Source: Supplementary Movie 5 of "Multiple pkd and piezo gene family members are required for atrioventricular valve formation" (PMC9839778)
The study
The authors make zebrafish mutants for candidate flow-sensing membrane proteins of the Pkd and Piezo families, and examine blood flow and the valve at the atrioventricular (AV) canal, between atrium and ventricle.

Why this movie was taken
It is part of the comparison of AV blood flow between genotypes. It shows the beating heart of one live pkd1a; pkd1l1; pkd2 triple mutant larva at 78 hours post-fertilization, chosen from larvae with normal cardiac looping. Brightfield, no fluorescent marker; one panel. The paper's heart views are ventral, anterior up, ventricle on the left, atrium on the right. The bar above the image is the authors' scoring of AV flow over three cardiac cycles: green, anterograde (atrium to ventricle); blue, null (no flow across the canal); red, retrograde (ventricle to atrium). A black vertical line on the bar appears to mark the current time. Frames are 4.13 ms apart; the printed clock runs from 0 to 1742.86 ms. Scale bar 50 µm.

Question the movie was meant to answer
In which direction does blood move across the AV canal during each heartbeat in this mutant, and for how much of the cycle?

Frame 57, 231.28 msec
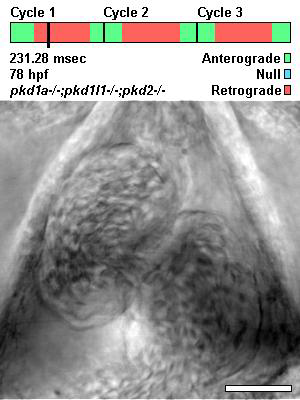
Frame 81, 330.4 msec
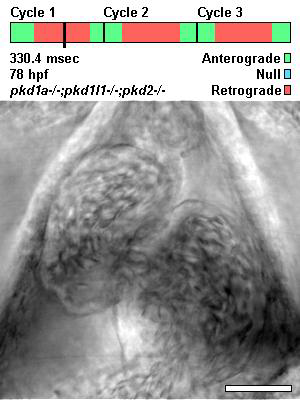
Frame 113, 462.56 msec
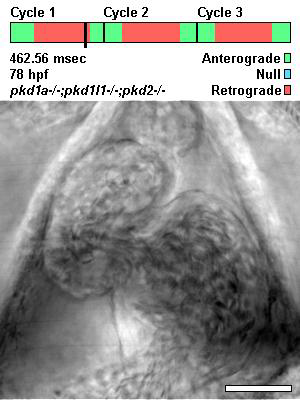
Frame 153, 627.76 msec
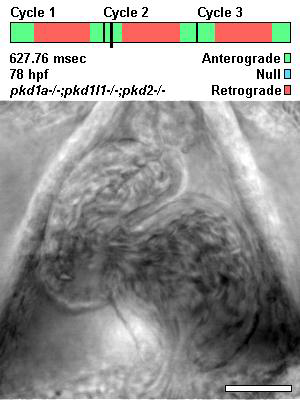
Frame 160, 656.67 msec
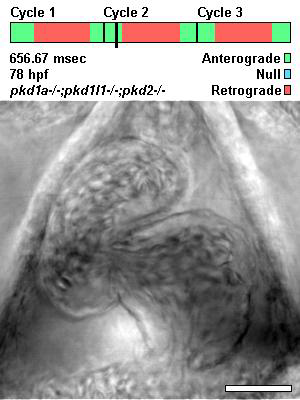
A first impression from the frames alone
Fast backflow starts late in systole, as forward ejection ends and while the ventricle is still shrinking. Seen: in all three beats anterior ventricular erythrocytes stop moving toward the outlet and turn toward the canal. Cells at the canal mouth speed up toward the atrium to about 0.6 mm/s (notes' estimate), while the posterior ventricle keeps lifting and the outflow region stays round. Known: a valve that simply never closes should leak most when ventricular pressure is highest, normally during ejection. Inference: the route of least resistance changes during systole, through rising outflow afterload, a closing outflow valve, or canal tissue that gives way or is pulled apart late.

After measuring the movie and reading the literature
Backflow speeds up as the ventricle stops ejecting
In one fish heart with a faulty valve, blood already leaking back into the atrium sped up about two- to three-fold in all three filmed beats as blood stopped moving toward the outlet, and late backflow with the same timing appeared in one milder mutant and one normal heart of the same age.

What cannot be settled comes first. Pressure, ventricular volume, canal width and the outlet valve were not measured, so the cause is untested. The comparison rests on one fish per genotype.

The reader's timing holds. In this triple mutant, cells in the anterior ventricle move toward the outlet, then reverse at frames 91, 226 and 364. Around then, in 3 of 3 beats, speed toward the atrium at the canal mouth rises from a median of 0.18 to 0.55 mm/s, and at the exit from 0.37 to 0.55-0.73 mm/s. In beat 1 the posterior ventricle still moves inward until about frame 112-114, so relaxation is an unlikely trigger.

One correction is needed. Backflow is already under way by mid-systole: cells cross from about frames 45-60 and the authors score retrograde from about frame 36. Some early streaks approach 0.5 mm/s by eye, and plain velocimetry in the canal showed no late rise, so the size of the speed-up is less secure than its presence. It also begins slightly before the anterior flow fully reverses.

The late timing is not special to this genotype. One pkd1a fish reverses at frame 95 with mouth backflow peaking near 110 at about 0.67 mm/s; one wild type reverses at frame 68 with backflow of about 0.3 mm/s at frames 70-74. In both the posterior wall is still lifting (one beat each). In these two the late flow follows a scored no-flow block. What this triple mutant lacks is that block, though Fig. 2e shows that other triple mutants can have one.

The simplest account, inferred, is that contraction outlasts ejection and the last squeezed blood leaves through a canal that does not seal. The reader's shift in resistance fits, but rising afterload and late loosening of the canal cannot be separated. Some evidence is awkward: in wild type, anterior back-motion outlasts AV backflow, so other flows contribute. Return from the bulbus is possible, though motion near the outlet is slower than farther in.

The paper plots percent of cycle per direction. Its movie bars display the late timing, but the passages I read do not discuss it. The nearest opened work already describes contraction-driven AV reversal and its relation to resistance. What remains is a modest timing detail: scoring by duration alone would not separate a slow leak from a late surge.

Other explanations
1. Canal tissue gives way or stops being squeezed shut late (about 45% as contributor, not exclusive). For: no-flow turns retrograde late in wild type and pkd1a. Against it as a mutant-specific mechanism: wild type does it too. Canal width untested.
2. Rising outflow afterload or outlet valve closure (about 45% as contributor). For: outlet-ward flow falls as AV backflow rises. Outlet valve and pressure untested.
3. Blood falling back from the bulbus (about 20% as contributor). For: anterior cells move away from the outlet, in wild type even after AV backflow ends. Against: back-motion near the outlet (-0.08 to -0.10 mm/s) is slower than farther in (-0.22 to -0.26).
4. Moving canal or focal-plane effect exaggerating the ratio (about 25%). For: the path shifts upward in systole and some early streaks reach about 0.5 mm/s. Against: the rise appears at mouth, exit and atrial side in 3/3 beats.
5. Ventricular relaxation (under 10%): posterior wall motion is still inward when the speed-up begins (also).

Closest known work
Nearest opened: PMC3751826 (passages): CFD and PIV of the zebrafish AV canal; ventricular contraction drives regurgitation that declines as the valve forms, and at 20-30 hpf the end of the peristaltic wave induces reversal through the canal. Same: contraction-driven systolic reversal. Differs: no comparison with outlet flow, no pkd mutants.
PMC2773122 (opened, passages): phase-resolved AV retrograde flow in wild type at 36-58 hpf, attributed to rising systemic resistance in a valveless heart. Same: physiological reversing flow and the resistance idea. Differs: earlier stage, and no link to the end of ejection in what I read.
PMC6831700 (opened, passages): valve-cell ablation raises the retrograde fraction to a 72 hpf-like pattern. Fraction only.
PMC11095463 and PMC8779957: abstract openings only, not opened.
Left as new: only the measured coincidence of the late backflow with the end of outlet-ward flow in three 78 hpf fish. My reading was by keyword, so this may be in print.

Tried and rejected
- Plain velocimetry at canal x 106-126 showed no late rise; attributed to static tissue. Subtracting a running temporal mean recovered flow.
- Canal-exit speed for frames 40-60 had correlation 0.2-0.3 and implausible scatter (0 to 1.5 mm/s); discarded, so early exit speed is unknown.
- The posterior bright-line detector jumped between lines; local tissue velocity was used.
- Positive control: the method recovers the scored anterograde phase (-0.37 to -0.55 mm/s).
- Specificity of the late timing to the triple mutant was rejected by one wild type and one pkd1a.

